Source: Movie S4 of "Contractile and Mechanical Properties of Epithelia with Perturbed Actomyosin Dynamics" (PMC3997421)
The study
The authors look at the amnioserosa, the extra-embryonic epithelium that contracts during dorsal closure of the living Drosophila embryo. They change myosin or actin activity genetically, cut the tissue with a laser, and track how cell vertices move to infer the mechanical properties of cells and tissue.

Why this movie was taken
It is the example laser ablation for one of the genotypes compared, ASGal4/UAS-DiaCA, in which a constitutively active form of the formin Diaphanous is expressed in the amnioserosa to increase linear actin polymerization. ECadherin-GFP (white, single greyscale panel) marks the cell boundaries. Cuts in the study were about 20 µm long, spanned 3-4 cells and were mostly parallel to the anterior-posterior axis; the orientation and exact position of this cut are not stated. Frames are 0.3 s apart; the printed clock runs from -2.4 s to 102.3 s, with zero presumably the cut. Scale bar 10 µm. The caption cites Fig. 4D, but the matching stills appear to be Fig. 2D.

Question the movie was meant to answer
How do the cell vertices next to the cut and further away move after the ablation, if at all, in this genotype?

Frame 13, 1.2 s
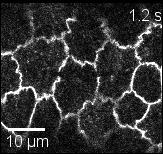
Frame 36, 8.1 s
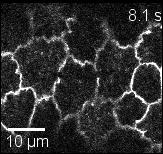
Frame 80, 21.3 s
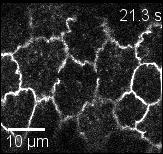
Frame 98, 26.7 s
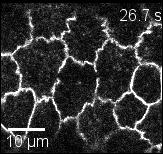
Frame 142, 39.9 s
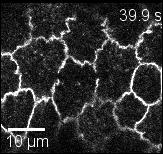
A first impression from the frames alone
A severed junction keeps its kink at a free end, so the zigzag seems to be a locked shape and not slack or end-loaded buckling. Seen: the severed tip keeps its hook whenever it is in focus, from 0.3 s to 102.3 s. The S-shaped contact at the top of the sheet and other zigzags also keep recognisable shapes for at least a minute. Inference: a contact buckled by end compression should relax once one end is free, and a slack contact should straighten as the vertices separate; neither happens. The shape is therefore probably held locally, by the apical cortex on both sides or by stiff or remodelled actin along the membrane. Excess formin-built linear actin is a plausible cause, but wild-type contacts zigzag too, so whether the lock is specific to DiaCA is open.

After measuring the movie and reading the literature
Cut cell junction keeps its hooked end
After a laser cut, one cell border in a fly embryo kept a small hook that it already had before the cut, and one hooked border in a normal embryo did the same for about a minute, so the hook alone does not show a special locked shape.

What could not be tested comes first. There is no actin or membrane label, no z-stack and no acute perturbation, and shape retention was not compared across many contacts. Each genotype offers one hooked stub in one embryo.

The first reader saw a cut contact in a DiaCA amnioserosa keep a hooked tip and read it as a locked shape. The hook is real: 1 of 4 cut stubs, sideways offset 4.8-5.4 px (about 1.4 um) throughout, patch match 0.94 or better to about 71 s and 0.89 at the end, when focus has drifted. But the step was there before the cut, at 4.9 px. The laser passed just beside it. The hook and the vertex below it then moved down by the same 2.7 px, though sideways they differ by 1 px and the traced chord lengthens about 12%, so the motion is nearly rigid, not exactly.

The cut is a weak test of locking. Vertices separated outward, 0.27 um at once and 0.6 um by about 10 s, which speaks for net tension and against end compression in this movie. That follows from the recoil and not from the hook. The strain was small, as the paper reports for DiaCA (Fig 2). A contact with cortex on both sides is not a free rod (inference). Slack is not excluded. The reader's option that cortex on both sides holds the shape remains possible but untested.

In wild type, 1 of 1 hooked stub also kept an L-shaped foot, from 1.2 to 59 s, through a larger recoil. So retention for about a minute is not special to DiaCA in these two embryos. Against this reading, the wild-type foot changed length (1.2 to 1.9 um, then 0.95 at 64 s), and its patch match fell to 0.83 at 40 s where DiaCA stood at 0.96. By about 28 s, 3 of 3 wild-type patches were at 0.89 or less and 6 of 6 DiaCA patches at 0.93 or more. Wild-type motion and wound closure may explain that, but a longer hold in DiaCA stays open at about 20%. The MLCK and Mbs cuts had no hook to follow.

The source paper reports strong junctional actin and immobile E-cadherin in DiaCA but not contact shape in what I saw; Figs 3 and S3 were not opened. The nearest paper opened, PMC6291457, cut ruffled amnioserosa junctions and measured recoil.

Verdict: observation confirmed, locked-shape interpretation not supported by this cut, cause unknown.

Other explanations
1) DiaCA holds contact shape longer through its stable junctional actin (20%). For: duration (over 100 s against about 60 s) and NCC above; 3 of 3 wild-type patches (hook, stub, uncut zigzag) were at 0.89 or less by about 28 s, while 6 of 6 DiaCA patches were at 0.93 or more; the lower-right stub stays smooth in DiaCA (roughness 0.21-0.30 px) but goes from 0.41 to 0.52-0.66 px in wild type; paper reports strong junctional actin and E-cadherin mobile fraction about 0.28. Against: one embryo each, larger recoil, motion and wound closure in wild type; DiaCA contacts are mostly straight in Fig 2D, Fig 5E' and S8. 2) Bleached and not fully severed (10%). For: small opening; low E-cadherin recovery expected in DiaCA; a lower-left vertex one row away also moved down 0.68 um by frame 81, so not all separation is local. Against: 0.27 um step at the cut on both sides while the far right pair showed 0 at frame 11; gap stays at background. 3) E-cadherin-GFP as an immobile residue that no longer follows the membrane: untestable here (3%). 4) Projection of a sloping junction: no z-stack; offset holds across refocusing (2%). End-compression buckling is disfavoured by outward recoil in this movie, not by the hook. Slack is not excluded.

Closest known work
PMC6291457 (opened) is nearest: single straight and ruffled amnioserosa junctions cut in WT and Rab5DN; ruffled ones recoil more slowly (about 0.2 against 0.4 um/s), and excess length is removed through endocytosis. Same: severed convoluted contacts in this tissue. Differs, and what is left as new: fine shape of the severed end over about 1-1.7 min, seen in 1 DiaCA and 1 wild-type stub; its videos of cut ruffled junctions were not seen and may show the same. PMC3997421 (source, opened): solid-like DiaCA tissue, stable E-cadherin. PMC3817131 and PMC11500814: search-result openings only, not opened.

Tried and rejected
Minimal-cost path tortuosity clips the hook tip; wild-type endpoints slip after about frame 150, so those late values are unused. The far-left template lost lock (NCC 0.56-0.62). Wild-type patch NCC after about frame 180 is unreliable because the search range is exceeded, so foot length was measured directly. Wild-type stub crumpling: roughness rise 0.41 to 0.52-0.66 px is small and depends on the rows chosen, so it is reported but not claimed. Searches 19-21 and 29-33 gave no closer paper. My first version said the opening was under 0.9 um (true only to about 22 s), gave the hook NCC as 0.94 to 78 s (correct: to about 71 s), and left out the uncut kink that stayed at 0.93 and the wild-type NCC decline; corrected here.

